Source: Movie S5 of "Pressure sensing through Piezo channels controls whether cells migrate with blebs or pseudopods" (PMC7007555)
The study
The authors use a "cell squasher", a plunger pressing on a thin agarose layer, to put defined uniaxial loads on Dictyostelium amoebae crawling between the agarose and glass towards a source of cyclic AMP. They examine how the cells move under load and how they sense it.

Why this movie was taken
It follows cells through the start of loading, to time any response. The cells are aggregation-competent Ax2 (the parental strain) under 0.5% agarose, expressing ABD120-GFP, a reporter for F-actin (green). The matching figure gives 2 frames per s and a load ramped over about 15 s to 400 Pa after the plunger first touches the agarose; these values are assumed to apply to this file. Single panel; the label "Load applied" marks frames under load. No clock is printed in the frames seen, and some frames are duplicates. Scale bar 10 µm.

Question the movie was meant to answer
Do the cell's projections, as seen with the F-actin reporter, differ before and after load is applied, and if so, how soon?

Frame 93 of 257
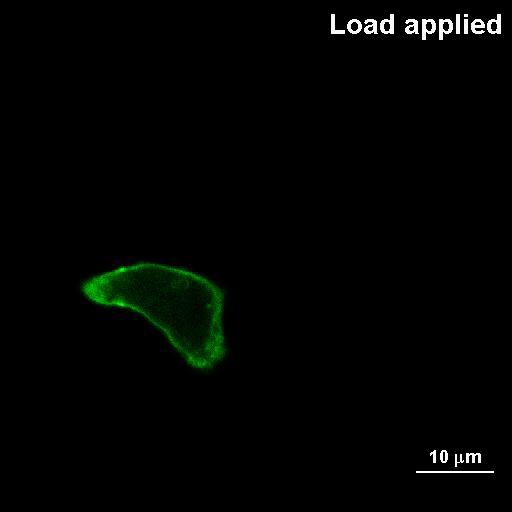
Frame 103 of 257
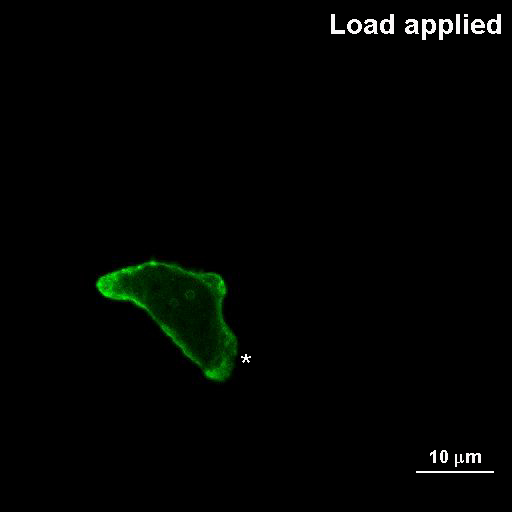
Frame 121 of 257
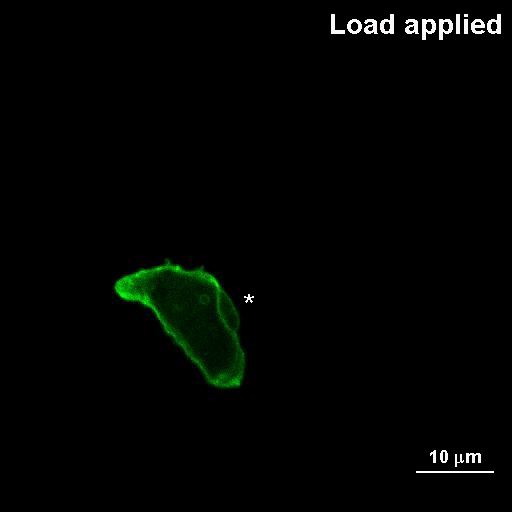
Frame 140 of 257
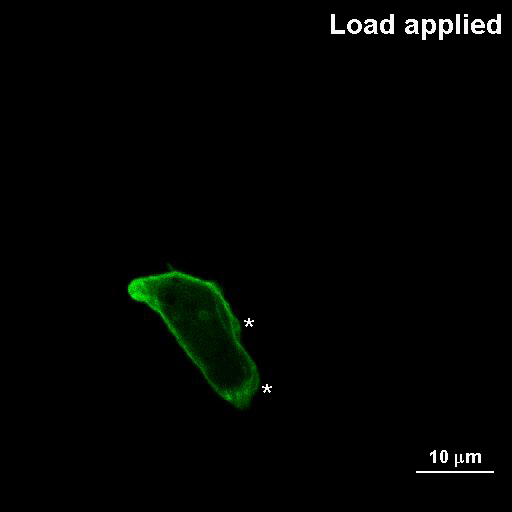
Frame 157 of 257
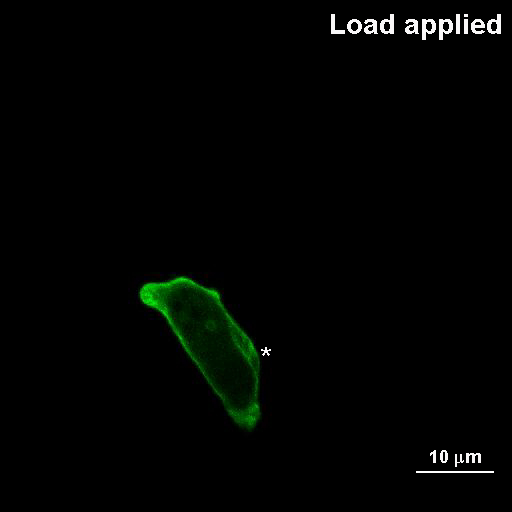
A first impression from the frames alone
Fine cortical ripples appear once blebbing resumes, then smooth out as the blebs and the cell extend. Seen: after the jump into frame 102, the cortex of the non-blebbing flank is scalloped, with a row of small bumps roughly a micrometre apart (clearest in 102-124). It is smoother by 140 and nearly straight by 157. The same flank was smooth before load and at 93-95. The notes do not mention this. Over the same interval large blebs form on the other flank and the cell lengthens. Established: bleb expansion needs extra surface, and amoeboid cells can store membrane in folds. Inference: load and shortening may leave surplus membrane and cortex buckled, and blebs and elongation may draw on this reserve. Sharper focus after frame 93 could have revealed ripples that were already there, and rows of small actin foci or gel contacts could look similar.

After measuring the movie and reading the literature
Small edge bumps appear and fade after squashing
In the one amoeba that could be measured, one side of the outline became faintly bumpy after squashing and then smoothed as that side pulled in and the cell lengthened; the bumps did not shrink when its largest bleb opened, and what causes them is untested.

The claim rests on one flank of one cell, and the tests that would show its cause (membrane or adhesion marker, fixed-focus stacks, a second cell at load onset) were not possible or not run.

When this Dictyostelium cell is squashed it shortens, bends and blebs. The first reader saw the opposite flank become scalloped, then smooth, and suggested that load leaves folded membrane which blebs and elongation use up.

The scalloping is real in the image. Roughness is about 15 nm before load, rises gradually from 25 nm to 36-37 nm (frames 102-124) and is 16 nm by 141-149. The movie is pixel-doubled, which could fake such a pattern on a diagonal edge, but the native grid gives 13, 33, then 15 nm, and smooth synthetic cells 6-7 nm. Fig. 2A, the same cell flipped, shows the bumps at 38.9 s and a smooth flank at 61.2 s. One caution: edge sharpness is steady, but the cortex looks wider while rippled, 0.77 against 0.61 µm, and narrows again, so a changed optical section may contribute.

The link to blebs failed in the one bleb tested: 35 nm before, 38 nm after. The bumps stay put on the substrate while tail and front advance 18 and 22 px, which the first reader named as refuting; but one pre-load flank was nearly stationary too, so this is weak. Three arguments do not decide. Inner and outer edges are out of step, but so are smooth frames. Excess contour is only about 0.15 µm, perhaps 0.4 µm allowing for blur, but the total outline hardly changed either. Bumps are not brighter in actin, which counts against actin spikes.

Smoothing goes with the flank drawing inward (r 0.90) and with lengthening (r -0.88), both slow trends over 36 frames. The retreat starts before smoothing; lengthening starts with it; yet frame-to-frame changes follow position (0.49) more than length (-0.20). I lean to local edge irregularities lost by retraction or stretching, about 45%, without separating these.

No other movie tests the time course (0 of 5). One steadily loaded cell (S3, 21-56 nm) is rougher than one unloaded cell (S1, 10-29 nm, one 58), with overlap. The paper's text does not mention the ripples. Wrinkles in Dictyostelium, absent in cells flattened under agar, and bleb growth from membrane invaginations are already known. This is a minor surface detail with an unsupported explanation.

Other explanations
1. Cortex or outline pulled taut as the cell lengthens, no link to blebs (about 25%). For: r -0.88 with length; onset of smoothing matches onset of lengthening. Against: frame-to-frame changes correlate only -0.20.
2. Surplus membrane folded by load, spent on blebs and elongation (about 13%). For: the same length correlation; SI Table S1 apparent surface area 472 to 344 µm2 at 400 Pa. Against: no drop across the largest bleb (35.3 nm in 109-116, 38.2 in 117-124; 1 of 1 tested), and roughness rose, not fell, after the blebs of 98-101. Visible excess contour is 1.7% against about 0.4%, about 0.15 µm on an 11 µm flank, or about 0.4 µm if blur hides two thirds (calculation). I no longer call this far too little: bleb arc was not measured, and total outline hardly changed (54.2 µm at 102-112, 55.0 at 183-211), so lengthening needed little new outline. One plane cannot give area. The inner/outer phase test is uninformative: r is 0.26 to -0.10 in rippled frames, 0.34 at 98-101, but also 0.43, 0.21 before load and about 0 in later smooth frames.
3. Different optical section or sloping wall after loading (about 12%). For: cortex width tracks roughness; stage and focus changed during 60-93. Against: gradient ratio unchanged; disappearance is gradual.
4. Pixel, codec or duplicate-frame artefact (under 5%): synthetic edges 6-7 nm; peaks scattered modulo 16 px; bumps also visible in Fig. 2A.

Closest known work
Nearest opened: PMC7156592 (passages). Dictyostelium show wrinkles and projections without an agar overlay and none by SEM when flattened to about 2 µm; dividing cells gain surface by exocytosis. Same: surface wrinkles and flattening in this organism. Differs: dividing cells, steady flattening, fixed-cell SEM. Left as new: only a transient, about half-minute edge roughness after sudden load, in 1 cell, cause unknown.
PMC9337749 (opened, passages): review; bleb growth depends on unfolding membrane invaginations, citing Goudarzi 2017 (not opened). The reservoir idea is thus already known.
PMC4807848 (abstract only): excess surface stored in bleb-like protrusions.
PMC6375592 (abstract only): membrane and cortex outlines in blebbing Dictyostelium under agarose, the method for a proper test.

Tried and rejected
Duplicates, staircase aliasing and codec blocks tested and rejected. Focus only partly rejected: gradient ratio is steady, cortex width is not. Dropped on review: that the inner/outer phase test excludes buckling (no positive control; smooth frames score alike); that the bumps hold far too little surface (outline nearly constant; blur); that bumps are actin-rich (brightness goes the other way). A check returned nothing and was rewritten as a check, which stopped on time at frame 175. Roughness spikes at 165 and 212-224 were attributed to outline failure or asterisks and left out.

